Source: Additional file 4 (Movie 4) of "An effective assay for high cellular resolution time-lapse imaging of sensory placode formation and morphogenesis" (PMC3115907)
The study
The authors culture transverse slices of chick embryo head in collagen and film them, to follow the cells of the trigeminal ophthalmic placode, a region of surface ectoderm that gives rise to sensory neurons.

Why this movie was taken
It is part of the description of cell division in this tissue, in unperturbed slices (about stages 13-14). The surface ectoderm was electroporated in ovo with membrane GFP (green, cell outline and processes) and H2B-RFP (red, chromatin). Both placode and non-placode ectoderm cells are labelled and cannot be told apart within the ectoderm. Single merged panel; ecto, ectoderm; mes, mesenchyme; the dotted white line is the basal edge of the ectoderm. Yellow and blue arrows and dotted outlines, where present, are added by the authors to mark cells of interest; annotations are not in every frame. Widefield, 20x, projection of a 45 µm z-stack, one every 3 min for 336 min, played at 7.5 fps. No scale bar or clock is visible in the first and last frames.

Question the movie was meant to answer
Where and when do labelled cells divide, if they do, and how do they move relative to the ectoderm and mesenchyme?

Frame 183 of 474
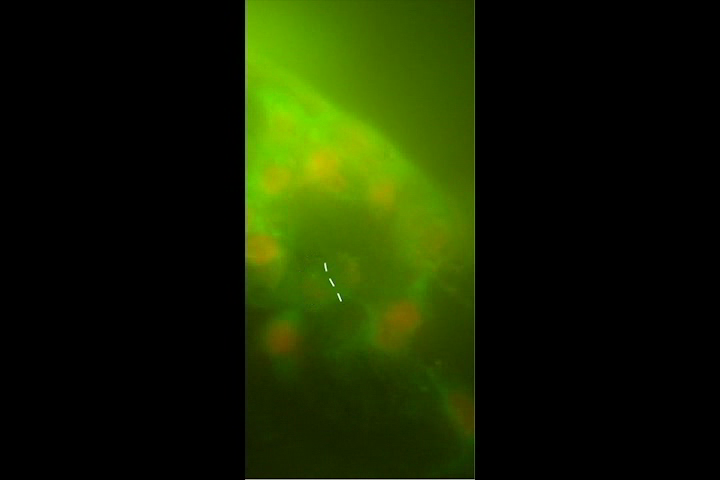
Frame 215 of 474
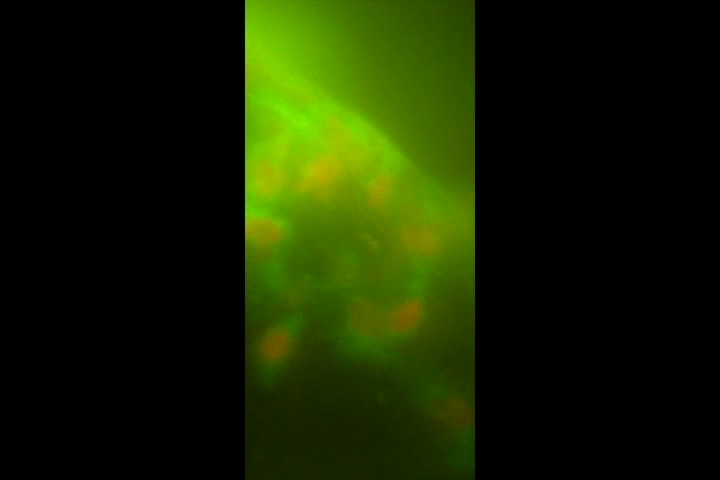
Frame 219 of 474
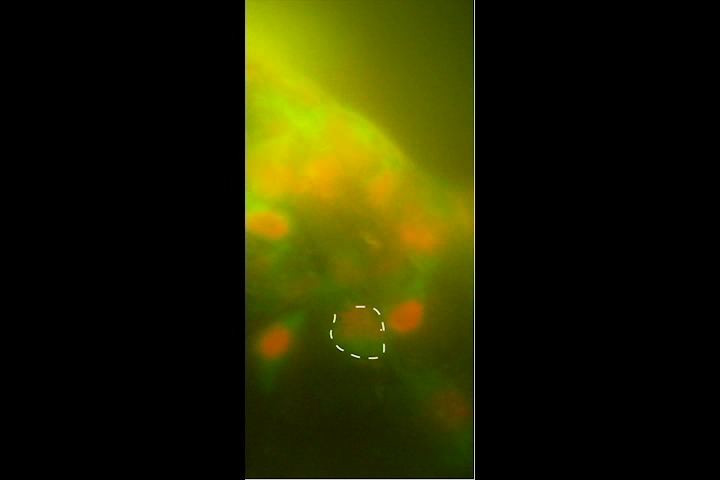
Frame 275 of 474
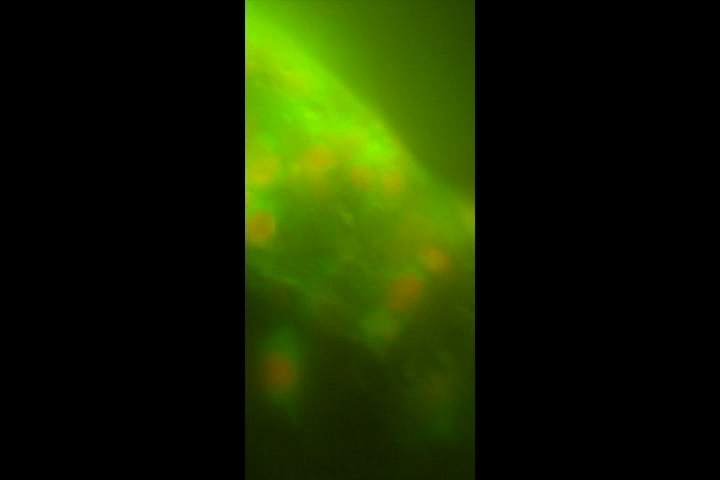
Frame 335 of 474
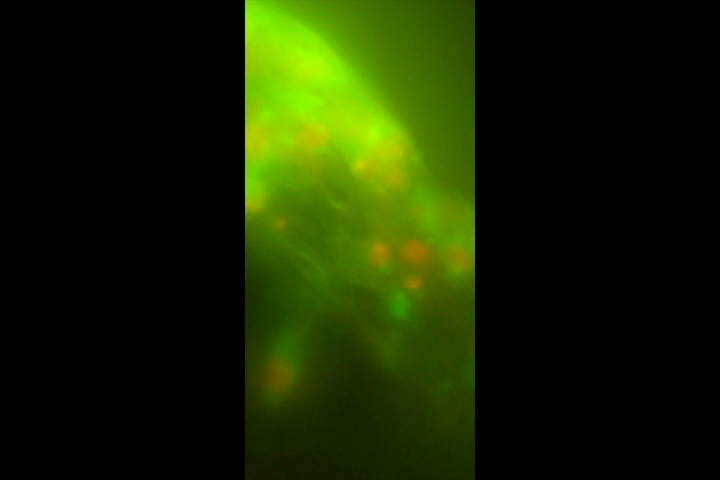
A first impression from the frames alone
The first exit may be partly the ectoderm withdrawing and leaving the cell behind. Seen: the basal cell's nucleus moves only about one to two nuclear diameters deeper in the whole film. From about frame 240 the deep ectodermal nuclei and visible basal edge shift toward the free surface by about two diameters, and the surface bulges outward. The tether lengthens while the nucleus hardly advances (about 307-347). Inference: the separation may owe as much to epithelial recoil, doming or slice curling as to active migration. That would change how delamination is scored in slices. No fixed reference is visible, so drift cannot be removed here.

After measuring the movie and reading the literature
Tissue edge shifts outward behind a leaving cell
In one filmed chick head slice, about two thirds of the late gap between one departing nerve-forming cell and the skin layer beside it came from the layer's visible edge shifting outward, but whether the tissue really withdrew or only tilted out of focus could not be tested.

Placodal neurons leave the surface ectoderm and enter the head mesenchyme. The first reader suspected that the first exit is partly the ectoderm backing away. Three tests that would settle this could not be run: registration to a fixed mesenchymal landmark, edge position in depth, and an independent slice with a visible basal edge. What follows is one cell in one slice.

From about 105-130 min to the end, the leaving nucleus moved inward 43 pixels, little more than one nuclear diameter, while the labelled basal edge beside it moved outward 82-92 pixels. About two thirds of this late separation is therefore edge movement. The edge outran the nucleus on 5 of 9 parallel lines; three lines on the right hardly moved. This graded pattern suggests bending or tilting, not sliding of the camera.

Several measurements limit the claim. Before that period the nucleus moved 32 pixels inward while the edge barely moved, so recession lengthened the gap and did not bring the nucleus to the edge. In the particular window where the reader saw the tether lengthen, the nucleus stood still, but edge readings disagree. The deep nucleus followed to the end moved sideways and slightly inward, and another may have been confused with its neighbour before dividing; the reader's shift of deep nuclei is thus unconfirmed.

Movies 6 and 7 are wider views of this slice, and movie 9 is presented as its ganglion region. Ganglion neurons share an early sideways drift but do not move outward. They are motile and the scale match is weak, so they argue against, without excluding, a general outward drift. At a second exit site in the same slice the edge also recedes at most thresholds. The bright-field movie cannot test the basal edge; its surface profiles and point tracks disagree.

The cause is open. Deep tissue blurs after mid-film, so an oblique edge sampled at a new depth could appear to recede, and tilt could move the outer surface as well. Fragmenting and departing cells also thin the labelled basal layer. I favour slice deformation at even odds, with depth shift close behind. Elastic recoil is not shown.

The authors redraw the basal line outward in Fig. 2C, but the text I read reports only cell speeds; I did not read the end of Methods. Passive displacement of placodal neurons is established in zebrafish. What remains is a caution: measure exits against the moving edge and the mesenchyme separately.

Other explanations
1. Depth shift: an oblique or tilting edge sampled at a new depth in the 45 um projection. 0.33 as the main cause. For: deep tissue blurs mostly after k55-75, as the edge recedes; late ectoderm brightening. The outward move of the outer surface does not exclude it, since tilt could shift both outlines. Against: ectoderm nuclei stay fairly sharp. Not separable without z-stacks.
2. Loss of labelled basal cells (exit, fragmentation): 0.12 as the main cause. For: fragments and exiting cell at k75-90. Against: the outer surface also moves out about 60 px.
3. Rigid stage or slice drift: 0.03. An early common sideways drift is real, but a rigid shift cannot move nucleus and edge oppositely.
4. Stationary edge with all separation by migration: 0.02 for the late gap, though it fits the period before k39.

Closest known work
PMC3115907 (source, opened): same recording; basal lines redrawn outward but exit described as cell movement, with no split of the separation.
PMC5561127 (opened, passages): nearest known. In zebrafish olfactory placode, cell bodies are displaced passively by extrinsic forces while axon tips stay anchored. Same: separation and process lengthening need not be active migration. Differs: intact embryo, cell bodies move, cause tested by perturbation and ablation. What is left as new here is only a one-cell, one-slice measurement that edge movement contributes to a scored exit in chick slices.
PMC10651105 (abstract opening only): otic neuroblast delamination in zebrafish; no epithelial withdrawal mentioned in what I saw.

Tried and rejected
Column-wise steepest gradient for the free surface was unstable. Matching movie 9 into movie 7 was weak (0.25), so the reference scale is approximate. Tracks of the second deep nucleus and ectoderm cluster jumped between nuclei and were not used. Movie 1 point tracks disagreed with normal profiles; neither is used as a repeat. No micrometre conversion: the 10 um bar in Fig. 2C would make nuclei implausibly small. Not possible with these files: bead or collagen registration of the fluorescence films, z-resolved edge position, an independent slice with a resolved basal edge.

